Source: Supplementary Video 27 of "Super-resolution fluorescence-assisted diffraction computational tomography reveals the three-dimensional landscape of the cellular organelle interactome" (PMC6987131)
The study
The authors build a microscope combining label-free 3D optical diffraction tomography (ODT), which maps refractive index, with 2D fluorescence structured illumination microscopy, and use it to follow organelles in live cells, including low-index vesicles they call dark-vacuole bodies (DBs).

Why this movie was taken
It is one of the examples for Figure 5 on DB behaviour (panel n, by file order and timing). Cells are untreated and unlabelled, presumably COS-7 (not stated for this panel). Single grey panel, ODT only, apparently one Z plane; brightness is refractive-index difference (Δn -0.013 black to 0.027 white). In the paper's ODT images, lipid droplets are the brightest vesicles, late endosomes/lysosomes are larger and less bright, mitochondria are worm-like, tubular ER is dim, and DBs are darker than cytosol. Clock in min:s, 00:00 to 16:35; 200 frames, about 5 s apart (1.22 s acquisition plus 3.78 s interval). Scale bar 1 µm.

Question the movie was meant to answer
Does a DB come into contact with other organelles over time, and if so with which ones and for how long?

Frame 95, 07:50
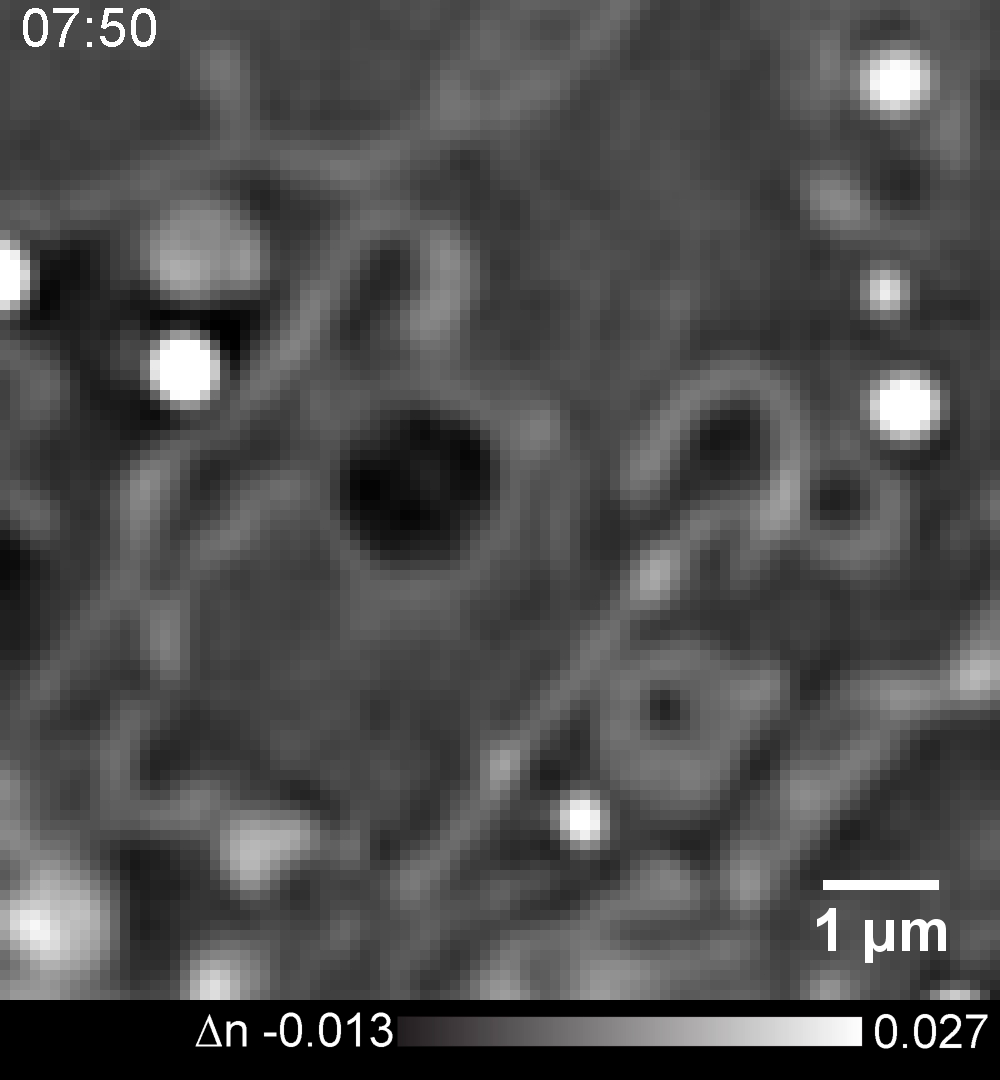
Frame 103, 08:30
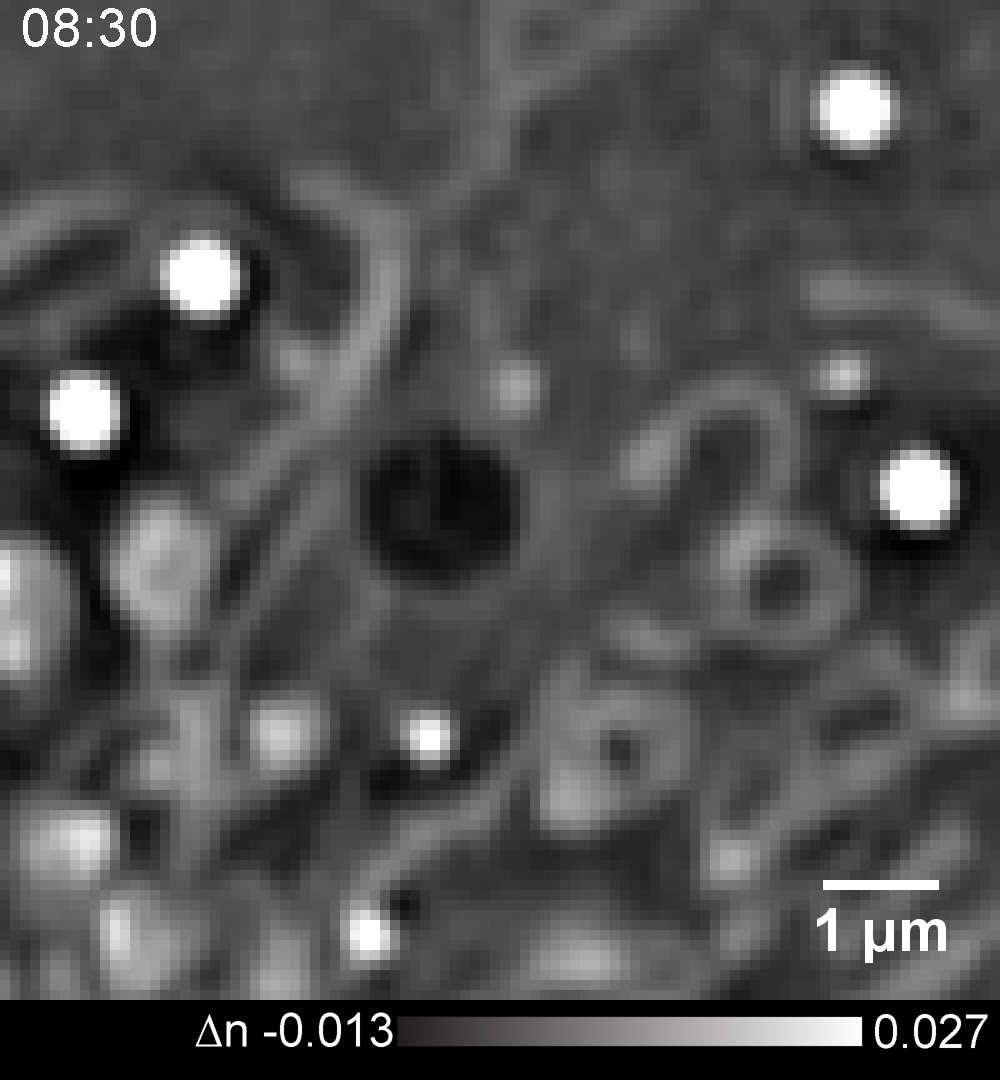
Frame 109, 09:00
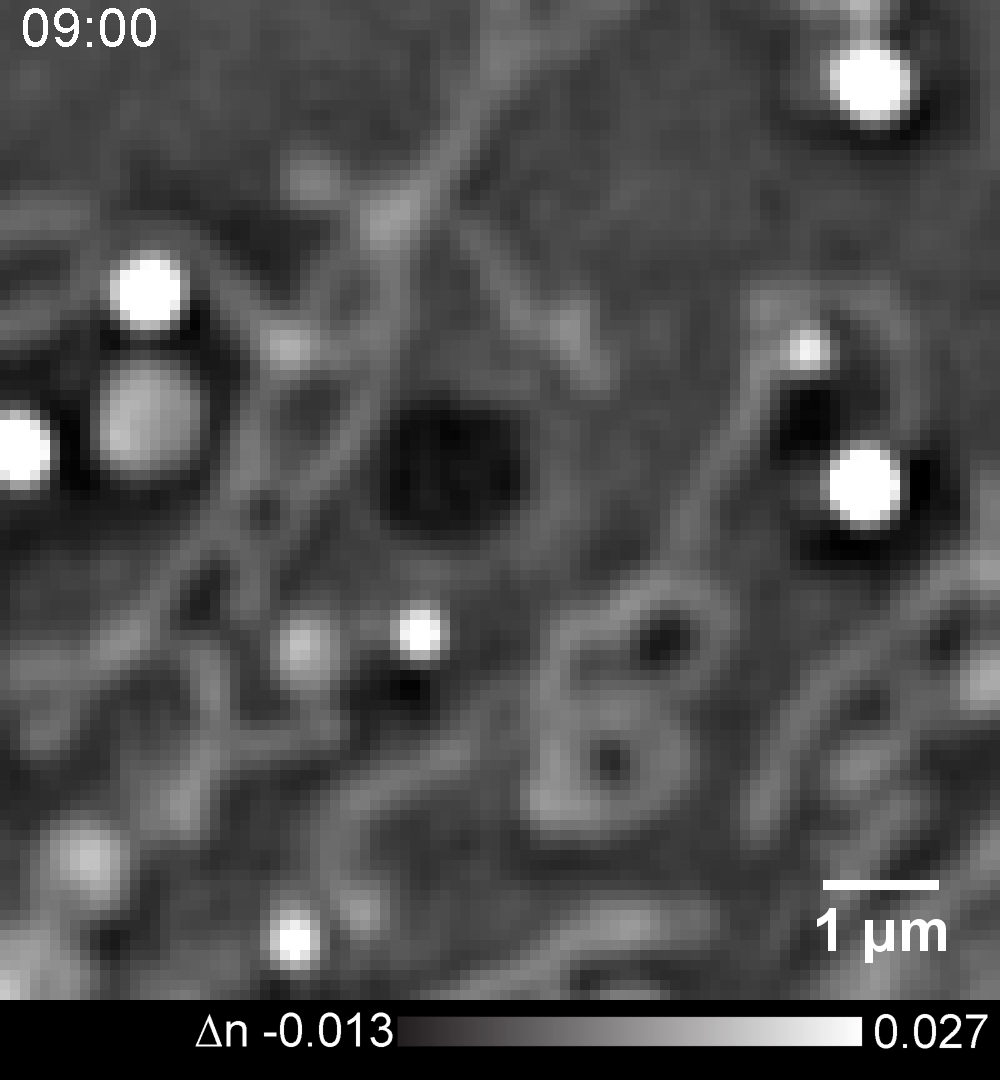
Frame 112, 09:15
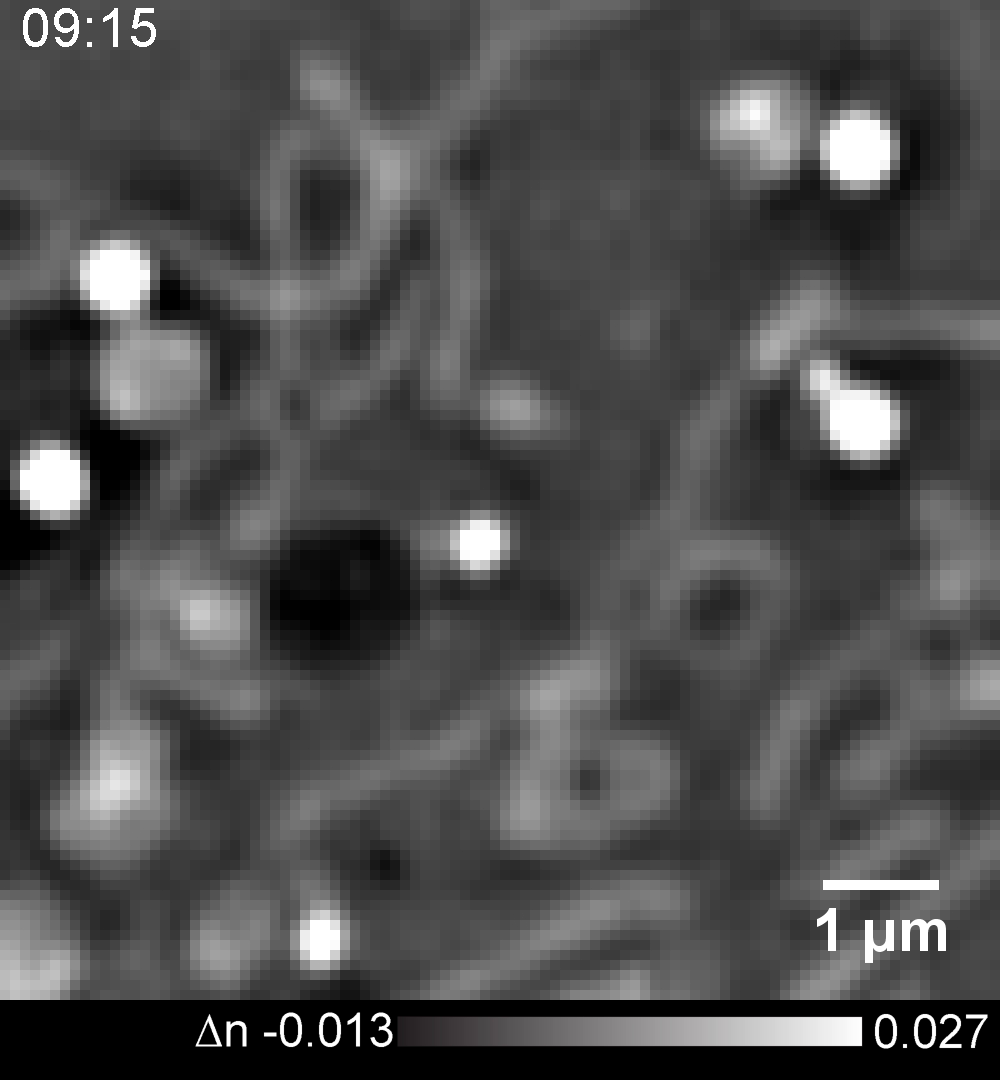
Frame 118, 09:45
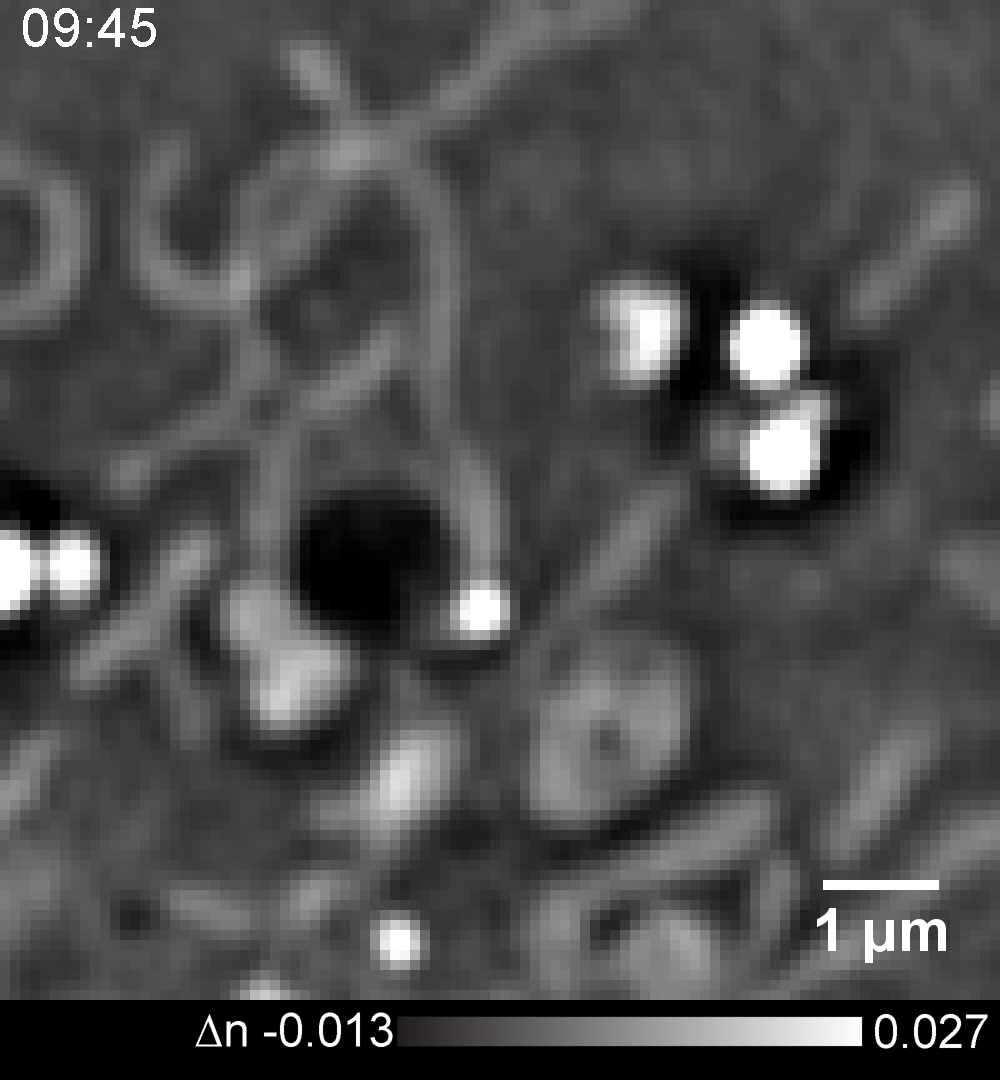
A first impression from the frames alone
A nearly stationary doughnut-like body keeps a pinhole centre for over nine minutes and appears to compact. Frames: from about 07:05 to 16:35 one body stays within roughly 1 µm while the DB, droplets and mitochondria move past. It is dim and angular near 07:50-08:00, then a smooth, clearly denser oval by 14:40-16:35, and a small dark pore is visible in nearly every view. The notes group it with generic rings and do not describe its density rise or immobility. Inference: a mitochondrial spheroid or doughnut closing around cytoplasm, a lamellar or autophagic body maturing, or a hollow lysosome-like body. A pore that persists while the wall densifies is not expected of a simple vesicle. Its fixed position also argues that the DB's net travel is not stage or whole-cell drift.

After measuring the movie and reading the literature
Doughnut-shaped body, probably a mitochondrion, keeps its pinhole
In one cell, one ring-shaped body, most likely a small curled or dented mitochondrion, keeps a tiny dark centre for over nine minutes while its wall roughly doubles in brightness, but a single optical slice cannot tell real thickening from the body tilting, rounding up or rising into focus.

First, the limits: this is one body in one cell, in one Z plane, with no marker. The two tests that would settle cause and identity, a 3D integral and labels, cannot be run on these files.

Within those limits the first reader saw something real. From about frame 80 a thick ring is visible among mitochondrial tubules and can be followed, with short blurred or covered gaps, to the last frame. A closed-ring detector finds it in 94 of 117 frames. Its centre stays within about 0.9 x 1.2 um, with median steps of 0.085 um against 0.25 um for the DB; the steps are uncorrelated, so the DB's travel is not common drift.

The wall rises from 4.4e-3 to about 11e-3 above cytosol while background and tubules stay flat. It is not smooth: it dips near frame 160 and steps up by 176. "Compacts" is not shown. Area falls only from about 1.65 to 1.33 um2, unevenly, while the noisy in-plane integral roughly doubles; simple in-plane shrinkage would conserve it. With a long axial response, tilting, rounding up or rising into focus are the plainest accounts, but the sustained late brightness is also what real densification would give. The pore centre lightens overall but returns towards cytosol level at times, and it is near the resolution limit. I did not simulate a filled disc, so an optical dip is not excluded.

I favour a curled or indented mitochondrion (about 60%, inferred). The early wall matches nearby tubules, and one ring of a coiled mitochondrion in Video 14 peaks at 9.6e-3. That is 1 of 5 movies opened, one ring in one frame, so it shows that such brightness is possible, not typical. Against this, the late body is twice as bright as local tubules, smooth and isolated, which suits a lysosomal or autophagic body (about 30%).

Fig. 5n, opened and enlarged, prints this body unmarked and leaves it out of the schematics; the passages read do not discuss it. The nearest paper opened shows uncoupled mitochondria becoming ring-looking globules within ten minutes, mostly blind dents with orifices near 150 nm; another describes ring- or cup-shaped spheroids that acquire lysosomal markers. What is left as new is small: one untreated, unlabelled example with a nine-minute index trace. If the body's total index through the 3D stack stays constant, geometry or redistribution explains it; if it rises, the body is gaining mass.

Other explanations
1. True densification of a mitochondrial spheroid, about 0.25. For: rise beyond flat controls, bright state sustained, smoother outline. Against: little in-plane shrinkage, partly stepwise and non-monotonic, one Z plane. Deciding 3D integral not available.
2. Lysosomal, autophagic or lamellar body, about 0.3. For: late brightness, smooth isolated oval; Fig. S17 shows occasional LC3 rings on lysosomes and large vacuoles. Against: early wall at tubule index, irregular early outline. I noticed no comparable persistent pinhole in late endosomes/lysosomes, but did not count them; several look unevenly bright.
3. Pore mostly a reconstruction dip, about 0.25. For: early pore below cytosol, dark halos round bright objects, size near resolution, centre level varies. Against: Video 14 rings have dark centres where the ring is seen to be open (hole 77 grey in one; 7 in another that may hold a DB). No simulated filled disc was run, so this is not excluded.
4. Replacement by another body, about 0.1: the blurred frames leave room; shape and place resume each time.
5. Display change or whole-field drift: controls flat, steps uncorrelated. Rejected.

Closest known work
Nearest opened: PMC5762872 (passages). Uncoupled MEF and HeLa mitochondria become ring-looking globules within 10 min; volume EM showed mostly blind indents (47% vase-like, mean orifice 154 nm) and 1% perforated. Same: ring-looking globule, small central hole, minutes. Different: CCCP, fluorescence plus EM, no refractive index. Left as new here: one untreated, unlabelled, unidentified example followed for nine minutes with a wall-index trace.
PMC4247758 (opened): ring/cup mitochondrial spheroids under CCCP or acetaminophen, with lysosomal markers; no label-free series.
PMC6922317 (passages): label-free index imaging of mitochondria; no doughnut in the passages returned.
PMC5320486 (abstract opening) and PMC12377718 (abstract opening): spherical and lasso/doughnut mitochondria under stress; not opened.
PMC6987131: source, opened.

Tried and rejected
First automatic backward tracking lost the body before about frame 112; replaced by hand-seeded tracking checked on marked montages. Frames 75-83 gave a high wall (7.7e-3) and integral (12.8), which goes against a steady rise; I set them aside because tubules and a droplet fall inside the outline. Earlier rings near the site (detector hits at frames 26-43; montage) could not be linked to the body, so no earlier origin is claimed. Contrast drift and stage drift tested and rejected. The DB fades while the body brightens, which suggested a shared focus change; frame median and tubule ridges stayed flat, but a depth change of the body alone is not excluded. Not done: tracking a second ring or lysosome as a matched control, and simulating a filled disc to test the pore.

